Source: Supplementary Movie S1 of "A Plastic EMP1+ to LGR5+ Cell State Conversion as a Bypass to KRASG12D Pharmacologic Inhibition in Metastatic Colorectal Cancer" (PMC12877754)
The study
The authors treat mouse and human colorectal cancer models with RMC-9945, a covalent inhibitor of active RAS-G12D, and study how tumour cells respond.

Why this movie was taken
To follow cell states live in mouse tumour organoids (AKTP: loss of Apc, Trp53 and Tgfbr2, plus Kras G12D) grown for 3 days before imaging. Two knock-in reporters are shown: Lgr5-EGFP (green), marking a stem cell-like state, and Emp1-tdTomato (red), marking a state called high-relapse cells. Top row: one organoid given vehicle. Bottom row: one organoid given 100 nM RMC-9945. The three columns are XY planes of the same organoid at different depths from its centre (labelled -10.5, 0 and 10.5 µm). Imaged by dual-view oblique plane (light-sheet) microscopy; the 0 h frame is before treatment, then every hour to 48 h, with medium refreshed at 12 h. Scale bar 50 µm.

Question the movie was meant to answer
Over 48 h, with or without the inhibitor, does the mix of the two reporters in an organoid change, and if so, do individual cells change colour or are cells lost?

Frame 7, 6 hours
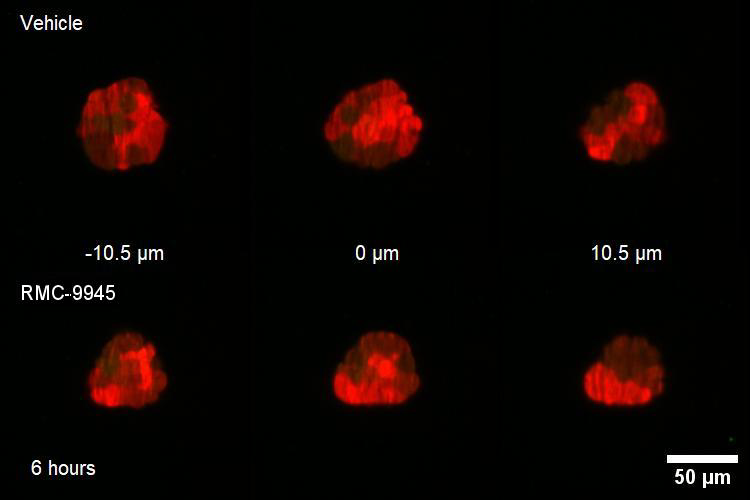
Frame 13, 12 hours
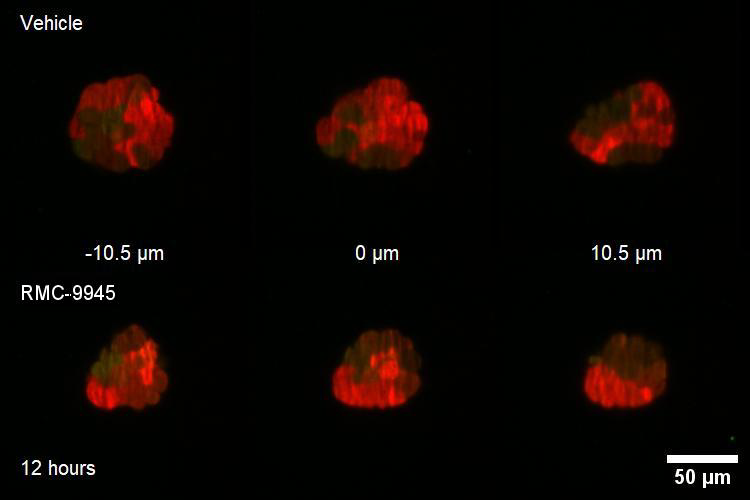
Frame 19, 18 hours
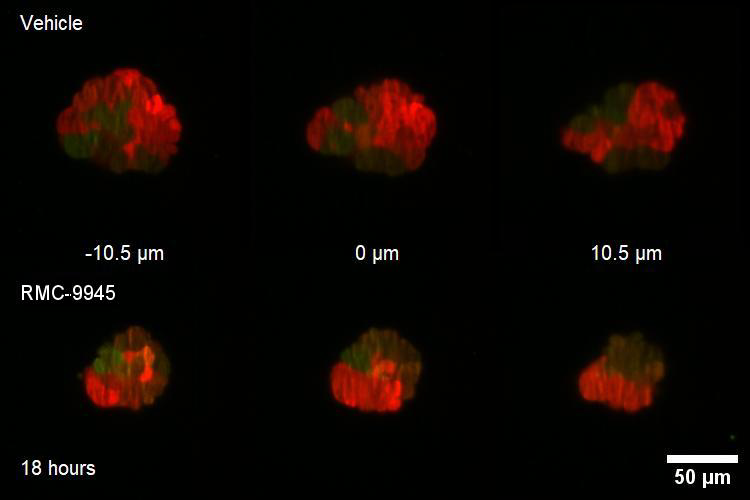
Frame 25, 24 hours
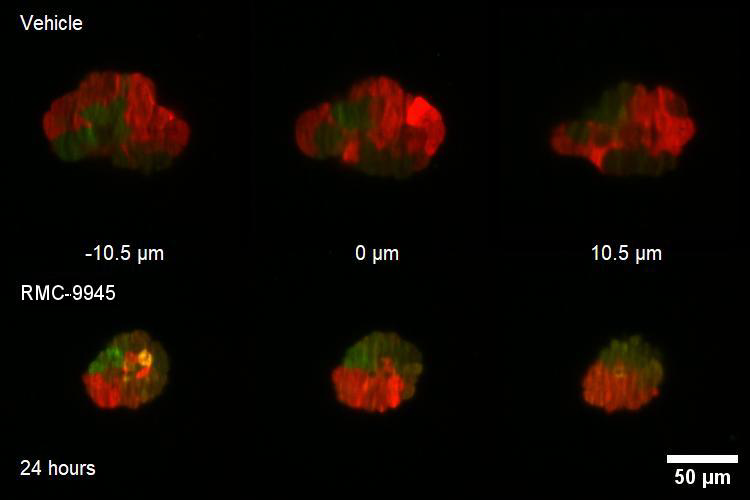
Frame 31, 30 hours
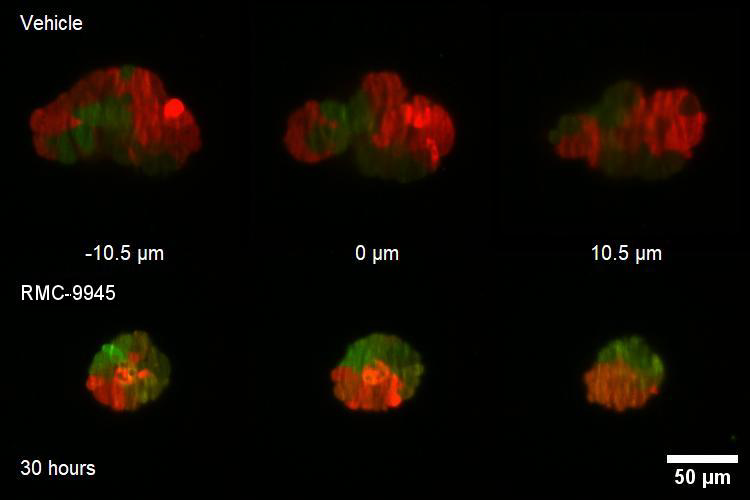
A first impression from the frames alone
Lgr5-EGFP also emerges without drug, so the inhibitor may speed or uncover a shift already under way. Seen: both organoids start almost wholly Emp1-positive, and a trace of EGFP rises in dim cells of both by 6-12 h. In vehicle it becomes coherent Lgr5 patches by 18-24 h that last to 48 h. My notes found summed EGFP rising similarly in both. Known: normal intestinal organoids pass through a regenerative state before Lgr5 cells appear. Inference: these tumour organoids, imaged 3 days after plating, may be leaving a similar state. RAS-G12D inhibition could spread or accelerate that exit while stopping growth dilution, rather than start a new programme.

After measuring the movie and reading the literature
Stem-cell marker also appears without the drug
One untreated tumour organoid also switched on a stem-cell reporter in patches, as the authors already report for 20 organoids, but it levelled off as a minority patchwork while the one treated organoid turned green almost throughout.

Tumour organoids broken up for passaging are thought to lose Lgr5 and enter an Emp1-high, fetal-like state. Does Lgr5 return without drug, and does RMC-9945 merely hasten that return?

What could not be tested comes first. There is one organoid per arm, no imaging before day 3, no growth-arrest control, no tracked cells and no raw intensities.

The observation is right in 1 of 1 vehicle organoid, in 3 of 3 planes. Mean EGFP rises from 7.5 to 14.1 at 12 h and 19.0 at 48 h, as coherent patches by 18-24 h. The patches avoid Emp1-bright tissue, the opposite of bleed-through.

The two arms end differently. Green area in vehicle levels off near 20% from 24 h (0.19 to 0.21), while in the treated organoid it goes from 0.75 to 0.94. A shift that stalls as a minority patchwork is not simply a slower version of the drug response, although the movie cannot exclude that the drug spreads it.

The first reader noted similar summed EGFP in both arms. In-plane sums do rise alike, 9.7- and 10.9-fold, and total per organoid probably rises more in vehicle. Vehicle grew; the treated organoid did not. Production per unit volume rises about 2.5-fold under drug if the display is linear, but the excess disappears under one plausible gamma. The movie alone therefore cannot separate synthesis from dilution. The paper's RNA data can: Lgr5 mRNA about fourfold higher at 48 h, nascent Lgr5 RNA raised by 6 h, and TOP activity about fivefold.

Following regions by optical flow, only 2-6% of the greenest vehicle tissue at 18 h came from the reddest quarter at 0 h, against 25% by chance. This leans towards recovery of Emp1-dim cells rather than conversion of Emp1-bright ones. Yet the 0 h green map does not predict 24 h patches beyond a rotated null, and regions are not cells.

The core is already in the source paper. Its text describes dissociation lowering Lgr5, then 'Under vehicle treatment, a population of Lgr5+ cells emerged over time', attributed to intrinsic plasticity; Fig. 4D-E plot 20 vehicle and 40 treated organoids. Related papers opened report the same plasticity in vivo and LGR5 induction by MEK inhibition. Supplementary Fig. S10 was unavailable. What is left is a small question about which cells make the vehicle patches, answerable from the authors' 3D data.

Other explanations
1. Growth dilution alone explains the drug difference (5%). For: drug organoid does not grow (about 1.1-fold volume against about 7); CellTiter-Glo falls to about 0.5 by day 1-2 while vehicle reaches 3.4 (Fig. 2A); production excess vanishes under one display gamma. Against: Lgr5 mRNA, nascent RNA and normalised TOP activity rise. As a partial contributor to EGFP brightness, 70%.

2. Drug only accelerates or spreads an exit already under way (20%, lowered). For: same direction; EpiHR and fetal signatures fall as ISC rises. Against: vehicle plateaus near 20% area instead of progressing, and Fig. 4D flattens. An exit that stalls below the drug's endpoint is not simply being sped up; 'spreads' stays possible. A drug series at days 1, 3 and 6 is needed.

3. Vehicle patches come from cells that were Emp1-dim (and EGFP-dim) at 0 h, not Emp1-bright cells converting (65% as main source). For: only 2-6% of the greenest 18 h tissue traces to the reddest quarter at 0 h; the 0 h green map predicts 6 h green (r 0.84, 0.72, 0.70 against rotated-map maxima 0.52, 0.45, 0.59). Against: by 24 h the prediction is hardly above the rotated null (0.55/0.51, 0.51/0.41, 0.67/0.68), and the flow itself decays (red match 0.59-0.66). Regions, not cells; growth was not separated from brightening.

4. Bleed-through or display artefact creates vehicle green (4%). Against: negative green/red correlation in 3 of 3 planes, and cohort plots.

5. Imaging or handling stress, or medium change, raises green in both arms (10% as contributor to the first 12 h). Both rise from the first hours; not tested, no unimaged control.

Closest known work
Nearest: PMC12877754 (source; opened). Same organoids, same observation, same dissociation and plasticity reading. Left as new: only the regional origin of the vehicle patches and the growth correction, both from one organoid.

PMC7616986 (opened, passages): same dual-reporter AKTP organoids; Lgr5-EGFP absent in disseminated cells and micrometastases; sorted populations regenerate one another. In vivo, no hourly film.

PMC7118369 (opened, passages): Lgr5-negative colorectal cancer cells produce Lgr5+ cells as metastases grow.

PMC6522484 (opened, passages): MEK inhibition raises Wnt activity and LGR5 in colorectal cancer organoids, with reduced proliferation.

PMC9592560, PMC7852609 (search openings only, not opened): fetal-like versus Lgr5 states. The source's ref. 21 was not identified or opened.

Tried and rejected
Bleed-through: rejected, correlation is negative. Repeated frames: none. Threshold, offset, volume exponent, half-life: do not change the production pattern. Display gamma: does change it, so the roughly 2.5-fold production excess and the 'half from dilution' estimate of my first report are withdrawn as firm numbers. Prediction of late patches from the 0 h green map: not sustained at 24 h above the rotated null. Single-cell tracking not attempted. Searches found nothing closer than the papers listed.

